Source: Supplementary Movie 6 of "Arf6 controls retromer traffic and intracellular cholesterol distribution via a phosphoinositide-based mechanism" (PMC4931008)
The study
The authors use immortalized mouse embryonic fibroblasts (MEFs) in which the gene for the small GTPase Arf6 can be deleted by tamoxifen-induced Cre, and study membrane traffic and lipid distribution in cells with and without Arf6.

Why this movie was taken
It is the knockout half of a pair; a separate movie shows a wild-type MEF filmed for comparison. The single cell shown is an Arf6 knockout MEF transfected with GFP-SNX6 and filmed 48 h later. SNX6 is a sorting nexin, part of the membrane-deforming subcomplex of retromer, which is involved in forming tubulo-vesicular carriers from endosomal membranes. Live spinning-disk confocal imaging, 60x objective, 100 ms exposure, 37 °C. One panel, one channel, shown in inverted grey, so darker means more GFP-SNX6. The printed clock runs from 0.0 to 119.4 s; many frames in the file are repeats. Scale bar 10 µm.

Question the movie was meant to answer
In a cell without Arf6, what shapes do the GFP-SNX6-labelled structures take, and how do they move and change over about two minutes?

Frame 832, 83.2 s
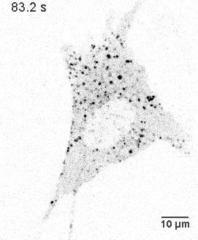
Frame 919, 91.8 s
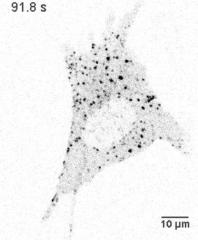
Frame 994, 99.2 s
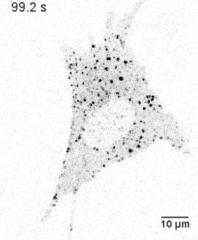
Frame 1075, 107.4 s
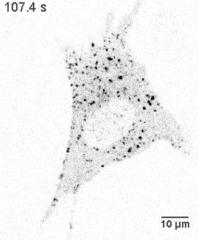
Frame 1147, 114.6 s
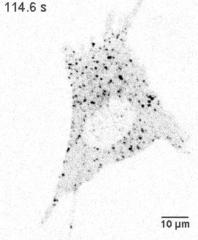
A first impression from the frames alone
An SNX6 tubule parts in its middle, leaving a stub that the endosome takes back. Seen: a continuous projection grows along the process from about 89 s, a gap opens near its middle at 98.8-99.0 s, a stub stays on the endosome, and the endosome is compact again by about 101 s while a separate piece remains. Known from other work: motor pulling on coated endosomal tubules can help break them, and carriers are often described as leaving near a neck. Inference: a mid-length break, with the stub retracting, suggests failure under tension or at a gap in the coat. It would show that scission can still occur without Arf6. A faint punctum near the tip leaves open a retraction beside a standing neighbour.

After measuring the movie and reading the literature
An endosome tubule appears to break partway along
In one mouse cell lacking Arf6, one membrane tubule about 5 micrometres long growing from an endosome loses its continuity near its middle within about 0.4 s: the near half shrinks back into the endosome while a spot of signal stays at the far end for some 4 s; a break is the likelier reading, but a tubule pulled back beside a separate vesicle is not excluded.

The tests that would settle this are missing or inconclusive. There is no membrane marker, so a cut in the membrane cannot be told from a gap in the SNX6 coat. A null test of whether the gap opened in the interior before the tip gave no firm answer. The event was seen once, in one cell, and not in the four other GFP-SNX6 movies, where only a few tubules were inspected.

The event itself is there. From about 89 s an endosome in the lower-left process extends a tubule toward the cell body at roughly 0.4 µm/s. Near 96 s it meets a faint punctum already standing 4-5 µm away. The line is continuous in all 12 frames from 96.4 to 98.6 s. By 99.0 s the stretch around 2.3-3.3 µm is at background while the far spot is unchanged, in all nine line placements tried. The near stub brightens for about 0.8 s, shortens and merges with the endosome by 101-102 s. The far spot stays brighter than the punctum was before contact until about 103 s, when a particle runs toward the cell body at ~4.5 µm/s and the excess disappears. Frames are unique and neighbours stay sharp.

I favour a break about halfway, at 60%. The main rival, at 28%, is a whole tubule retracting fast beside a vesicle. At 98.8 s the middle dips and the outer part does not, but the contrast is no larger than chance in 4 of 9 settings, and the tip was dim and receding. The endosome regained only half of the near signal lost.

The cause is untested. Tension is not supported: nothing stretched before the gap, and the endosome moved back only some 1.5 s later. That scission can occur without Arf6 is clearer in the knockout plus DMSO movie, where one intact tubule leaves its endosome from the neck at 93.4-94.4 s. This fits the paper, which reports longer and more persistent tubules, not a block.

Break position is already a scored trait. For GFP-SNX1 tubules, in MEFs too, breaks within 1.5 µm of the endosome, breaks elsewhere and collapses were counted, and breaks elsewhere rose when spastin was impaired. At ~2.7 µm this one would be 'elsewhere'. What is left as new is one probable example with SNX6 in an Arf6 knockout. Wild type and knockout were not compared; scoring tubule fate in both with a membrane marker is the next step.

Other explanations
1) Whole-tubule retraction beside a standing vesicle (~28%). For: a punctum stood at 4-5 µm before contact; puncta occupy the place again at 107-110 s (37.7±5.3); the tip was receding (5.5→4.9 µm) and dim at 98.8 s; a 0.2-0.4 s retraction of this length is too fast to resolve; interior-first order does not pass the null test reliably. Against: far signal afterwards (50) exceeds the punctum's pre-contact level (35-37), and 3.4-4.4 µm never dips while the middle empties.
2) SNX6 coat lost over continuous membrane (~6%): not testable in one channel; stub shortening with brightening argues against.
3) Undocking of a tubule from a vesicle, not a cut (~4%): the gap centre is ~1.3 µm short of the punctum, though undocking followed by retraction merges with rival 1.
4) Focus or display artefact (~2%): neighbours stay sharp, frames unique.

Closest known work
Nearest: PMC5412567 (opened), Allison et al. 2017. Live GFP-SNX1 tubules in MRC5 cells and MEFs scored as fission at the base (within 1.5 µm), fission elsewhere, or collapse; more break elsewhere when spastin is lost; >80% of breaks lie at ER crossings. Same: SNX-BAR tubule breaking away from the base, in MEFs, in a cell with impaired fission. Left as new: SNX6 instead of SNX1, Arf6 loss instead of spastin, one probable example; stub retraction is not mentioned in the passages read.
PMC2714578 (opened): GFP-SNX6 structures undergo repeated fission and fusion; p150glued loss gives static extended tubules; motor force proposed to aid fission. No break position in passages read.
PMC5576516 (opened): BAR-scaffolded tubes pulled in vitro break mostly at a scaffold edge, along the tube, at neck or tip. Different protein and setting.
PMC9274145 (opened): ER contact and actin define fission position of late endosome buds.
PMC3734076: tried, not in the open collection.

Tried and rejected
Against my reading: (a) interior-first null test, 98.8 s contrast z 1.3-3.0 versus null maxima 1.3-3.0, above null in only 5 of 9 settings; (b) tip dim at 98.8 s, z -1.3 to -2.1, and receding 5.5→4.9 µm beforehand; (c) endosome regains only about half of the proximal loss; (d) standing and later puncta at the same place weaken the far-mass argument; (e) faint streak to ~8 µm at 98.2-98.6 s, possibly a fragment leaving or unrelated traffic before the gap; (f) endosome shift too late for elastic recoil; (g) no second mid-length break.
Rejected method: automatic ridge detection in five movies picked up rows of puncta and cell edges, so no frequencies are given.

